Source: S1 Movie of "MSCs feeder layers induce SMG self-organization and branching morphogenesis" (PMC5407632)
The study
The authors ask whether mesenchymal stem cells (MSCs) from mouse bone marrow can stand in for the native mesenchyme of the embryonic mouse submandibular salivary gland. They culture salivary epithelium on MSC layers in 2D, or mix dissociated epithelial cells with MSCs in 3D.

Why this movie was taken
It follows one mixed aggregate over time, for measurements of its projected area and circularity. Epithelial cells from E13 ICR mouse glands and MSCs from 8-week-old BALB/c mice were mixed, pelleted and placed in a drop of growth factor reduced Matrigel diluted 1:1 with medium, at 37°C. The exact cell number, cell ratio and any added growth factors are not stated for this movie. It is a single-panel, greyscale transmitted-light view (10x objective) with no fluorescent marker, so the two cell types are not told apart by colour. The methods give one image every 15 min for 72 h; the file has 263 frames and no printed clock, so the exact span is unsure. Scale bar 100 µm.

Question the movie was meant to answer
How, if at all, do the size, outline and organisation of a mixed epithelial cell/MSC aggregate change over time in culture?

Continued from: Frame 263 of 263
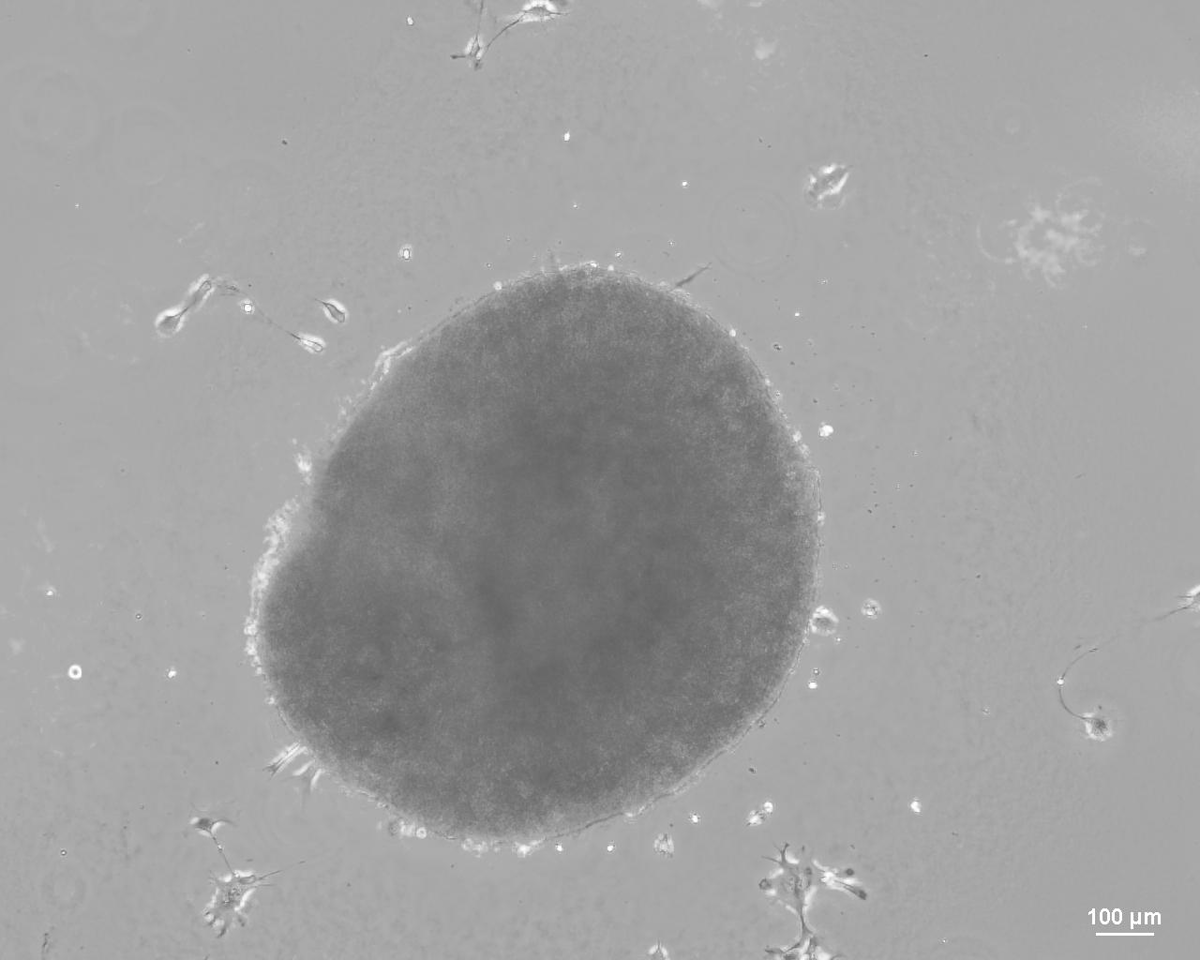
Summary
The aggregate behaves as a cohesive, contracting tissue. Cell–cell adhesion, probably cadherin-based, lets actomyosin tension act across the mass, while packing and the gel resist it. In chick mesenchyme, condensation fails when myosin II or ROCK is inhibited (PMC4523177), but nothing here reports either. Times are nominal (15 min per frame).

At 0 h separate round cells form a ragged, two-part mass. By about 8.5 h most have cohered and the side lobe has fused at a second point, enclosing a hole. By about 21 h the open hole is gone, and its seam fades by about 42 h. Contraction is fast at first, then about 10 µm/h at the lobe edge near 24–40 h. From about 42–62 h the mass also slides toward its lobe side. It ends near 65 h about 1 mm across, rounder and smoother, still losing just under 1% of its area per hour, so no plateau is reached.

Meanwhile, marginal cells extend spindle-like processes, and some leave, wander or return. One free cell rounds up and splits in two (frames 182–189), so division continues outside the mass, and one detached cell fragments (93–96). This resembles mesenchymal migration, but identity is unknown. No buds or lumens appear.

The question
Partly answered. Size and outline are clear: the mixed aggregate shrinks and rounds. Its projected area halves, from about 1.55 mm² once all of it is in view (frame 68), through 1.45 (87), to about 0.75 mm² (263). The total loss is larger, but frame 1 runs out of the field. Circularity of the smoothed outline rises from about 0.77 (68) to 0.86 (263). The ragged, two-lobed outline (frame 1) becomes one mass with notches (87), then a smooth shape with one shallow notch (213, 263).

Internal organisation is not answered. Cells pack together and the lobe integrates, but the interior darkens and loses fine texture without gaining coarse pattern, which thickness alone could explain. Without labels, an epithelial-only control or an MSC-free comparison, the movie cannot show which cells drive compaction or whether MSCs replace mesenchyme.

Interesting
1. *The mass slides while contracting, partly in jerks (frames 169–249).* The lobe edge advances as the opposite edge retracts, with one step of about 12 µm (190) and one jump of about 25 µm the other way (205), in which the area hardly changes. Uneven anchorage to the gel could cause this. The sliding is fairly certain, the cause a guess, and the tissue darkens at 205, so handling could explain that jump. Test: beads in the gel for traction maps, with blebbistatin or integrin blockade.

2. *Cells outside may move in two ways.* Spindle or star-shaped cells extend and retract processes, while a few small bodies travel at about 80–170 µm/h. The latter could be amoeboid cells, perhaps haematopoietic carry-over from marrow. Confidence is low, as few were followed. Test: label MSCs and epithelium separately, stain CD45, and track faster.

3. *A thin, smooth rim appears late (frames 213, 263), mainly along the lower right.* It could be flattened cells enveloping the mass, as sorting might produce, or deposited matrix. Confidence is low, since edge optics can look similar. Test: confocal sections stained for E-cadherin, vimentin and laminin, with labelled MSCs.

